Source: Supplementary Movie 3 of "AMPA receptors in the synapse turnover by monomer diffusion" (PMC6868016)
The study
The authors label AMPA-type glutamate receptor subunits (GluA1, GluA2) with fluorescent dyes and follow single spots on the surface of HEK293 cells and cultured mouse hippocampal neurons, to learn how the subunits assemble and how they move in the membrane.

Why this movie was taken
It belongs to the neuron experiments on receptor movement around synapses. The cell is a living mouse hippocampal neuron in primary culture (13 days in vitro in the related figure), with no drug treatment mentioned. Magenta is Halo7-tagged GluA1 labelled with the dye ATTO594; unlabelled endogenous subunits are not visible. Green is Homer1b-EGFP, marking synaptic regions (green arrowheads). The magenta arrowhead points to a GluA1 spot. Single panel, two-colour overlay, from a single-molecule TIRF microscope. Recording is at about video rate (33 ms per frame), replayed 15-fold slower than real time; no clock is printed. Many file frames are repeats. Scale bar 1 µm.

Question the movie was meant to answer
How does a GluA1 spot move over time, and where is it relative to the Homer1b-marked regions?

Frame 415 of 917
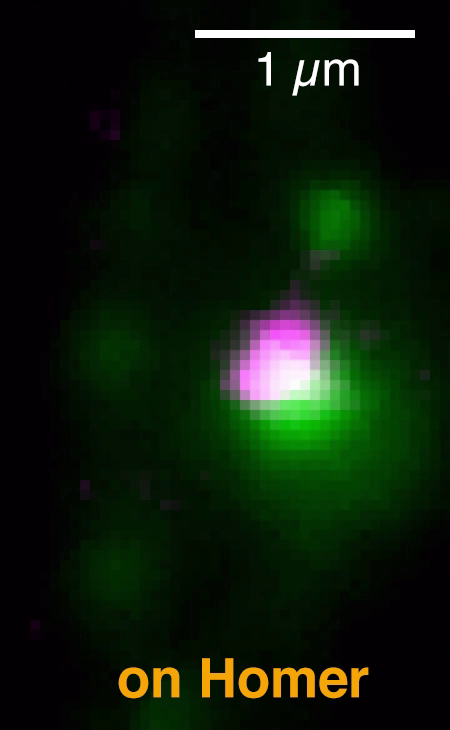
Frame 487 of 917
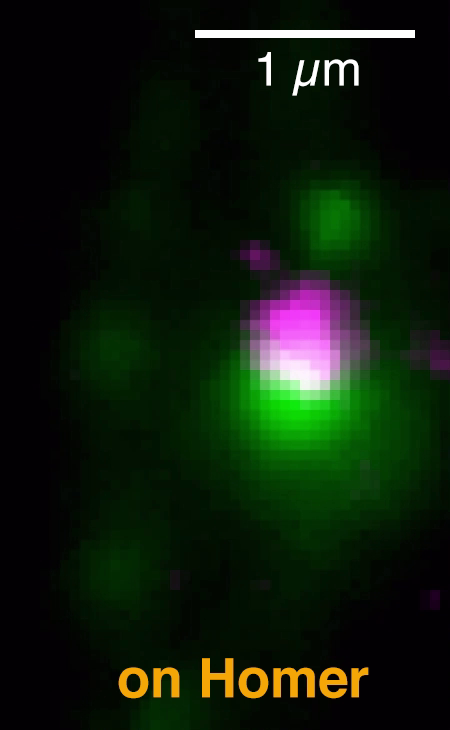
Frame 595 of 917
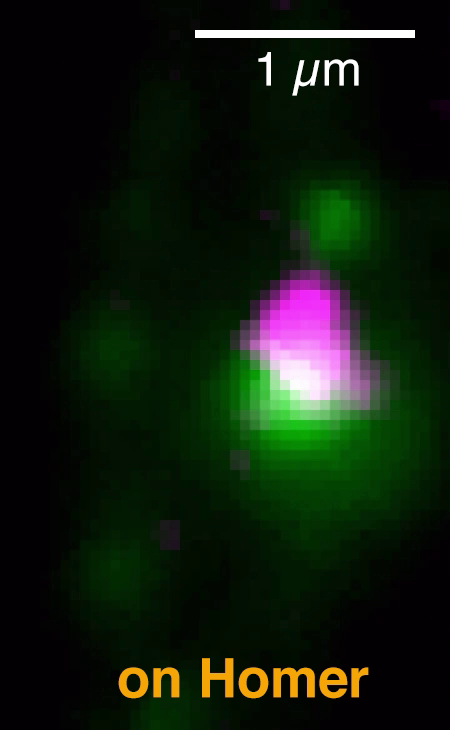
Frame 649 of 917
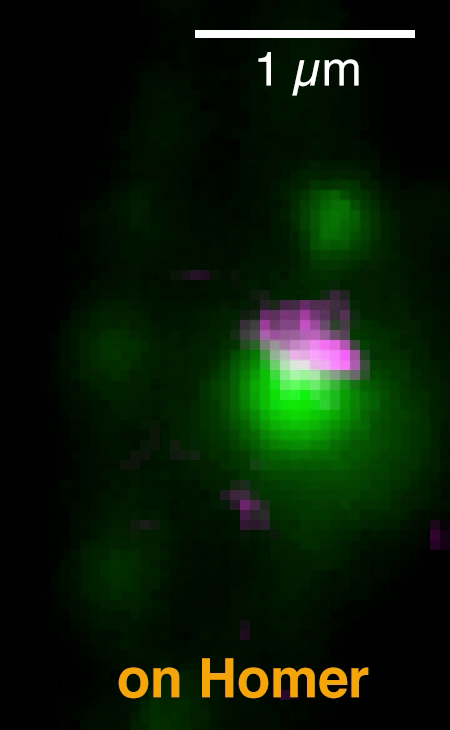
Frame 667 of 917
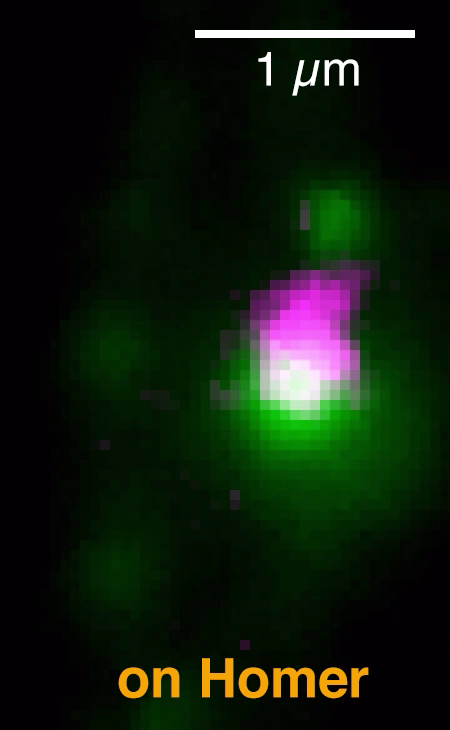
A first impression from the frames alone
The receptor stays at the synaptic region without slowing: step size is unchanged while its range shrinks. Seen: during the labelled stay (about 0.7 s) the GluA1 spot keeps moving in and out, with centre positions about 0.1-0.27 µm from the Homer1b centre. Single steps are about as long as outside, but net displacement levels off near 0.1 µm and outward steps are soon reversed. Known: stable binding through TARP-PSD-95 should shorten steps as well as confine. Inference: GluA1 (as subunit, dimer or tetramer) may be corralled by crowding or very brief binding rather than anchored, and so may visit a synapse while still mobile. Chance return and localisation error from the changing spot shape remain possible.

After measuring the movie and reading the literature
Receptor is briefly held near a synapse
In the one filmed visit, a labelled glutamate receptor spot stayed within a zone about 0.2 micrometres wide at a synapse for 0.67 seconds, but the claim that its steps were as long as outside cannot be upheld, and the source paper already plots both the confinement and shorter steps.

The tests that would decide this could not be run: there is one spot, one visit and one movie, and no fixed spot on the same synapse, no blocked binding and no control protein. The other two movies contain no synapse entry (0 of 2).

The question is whether a GluA1 spot reaching a synapse is stopped there or merely kept from leaving. The first reader saw its range shrink while its steps did not, and inferred corralling rather than anchoring.

The shrinking range is real in this track. Over the 20 images labelled 'on Homer' the mean square displacement is flat near 0.010 um2, against a climb to 0.167 before entry, and steps tend to be reversed. Free diffusion at the outside mobility gives so compact a stay in 0.1-4.9% of simulations, though in 11-15% if the spot was already slow.

The unchanged step size is not established. The median is 56 nm on Homer against 83 outside. The difference is not significant, but the ratio's interval (0.50-1.26) includes a halving, and power was about 53%. Early steps are long (113 nm) and later ones short (46 nm), in all three trackers, which speaks against 'without slowing'. That split is itself fragile: p is 0.018 to 0.054 by tracker and up to 0.12 against a uniform stay.

Could it be jitter around an anchored receptor? That needs 40-50 nm of error. The paper gives 12 nm for fixed dye, and the quiet later half suggests at most 24 nm if error is constant. Yet likelihood alone barely separates the two, so I put real confined motion at about 55% and jitter at 25%. What confines it is untested: crowding, a fence and rapid rebinding look alike at this frame rate.

The source paper answers the main question with more molecules. It says entering receptors keep diffusing quite rapidly, plots shorter steps on Homer (Fig. 8c), repeats this for endogenous GluA1, fits confined diffusion for GluA1 and GluA2, and proposes continual TARP2 rebinding. Its reviewer file says single-spot curves were too noisy to fit, the same limit met here. This track is looser than the paper's average resident receptor.

Outside that paper, slowing by crowding without binding and diffusion within synaptic nanodomains are in print. What is left is a weak hint that slowing follows arrival. Aligning many entries on arrival time, with fixed-spot error measured on Homer, would test it.

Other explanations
1. Anchored receptor plus localisation jitter throughout, about 25%. For: jitter of 49 nm per axis fits nearly as well as confined motion (nll -100.7 v -101.8), and a uniform jitter model gives the early/late split with p 0.05-0.12. Against: it needs about 40-50 nm error, 3-4 times the coverslip value; order shuffling gives von Neumann ratio 0.70, p=0.023, though a slow shift of mean position (about 51 nm in x between halves) could cause this.
2. Chance compactness of free diffusion, about 10%. Against: 0.1-4.9% at outside mobility; for: 11-15% if D is 0.02-0.03, and the clip was chosen for its stay.
3. Mobility truly unchanged in a fixed corral for the whole visit (first reader), about 10%. For: no significant overall step difference. Against: the fivefold fall in lag-1 MSD (fragile), and shorter steps across the paper's tracks (Fig. 8c).
4. Curved or tilted spine membrane foreshortening motion in projection: untestable here.

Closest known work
PMC6868016 (opened, the source): same clip; confined yet mobile receptors on Homer, with shorter steps, contrary to the finding's title.
PMC4956670 (passages opened; Li & Blanpied 2016), nearest outside paper: single transmembrane probes show saturating MSD inside the PSD, and a probe that does not bind PSD-95 is still slowed where PSD-95 is dense, so crowding without binding is already proposed and tested. Differs: model probes, and diffusion about 100-fold slower inside.
PMC5779237 (passages opened; Lee 2017): GluA2 diffuses in stable nanodomains in PSDs rather than sitting in fixed slots. Differs: long residence, slow diffusion.
PMC5812565 (abstract opening only): model of AMPAR self-crowding.
Left as new: only the untested hint, from one track, that slowing follows arrival by about 0.3 s.

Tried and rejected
Repeated or spliced images: none within the 41. Bias from saturation or spot shape: three trackers and a raw-pixel fit agree on the step pattern. Localisation error from checkerboard half-fits (1-2 nm) or block bootstrap (7-8 nm): rejected, neighbouring pixels are correlated. Movie 2 as control: too few images, two merging spots. Movie 1: three zero-motion tracks are taken to be static overlay features, not receptors. Drift: untestable because the green channel is a still. A firm two-phase claim: withdrawn after a check.

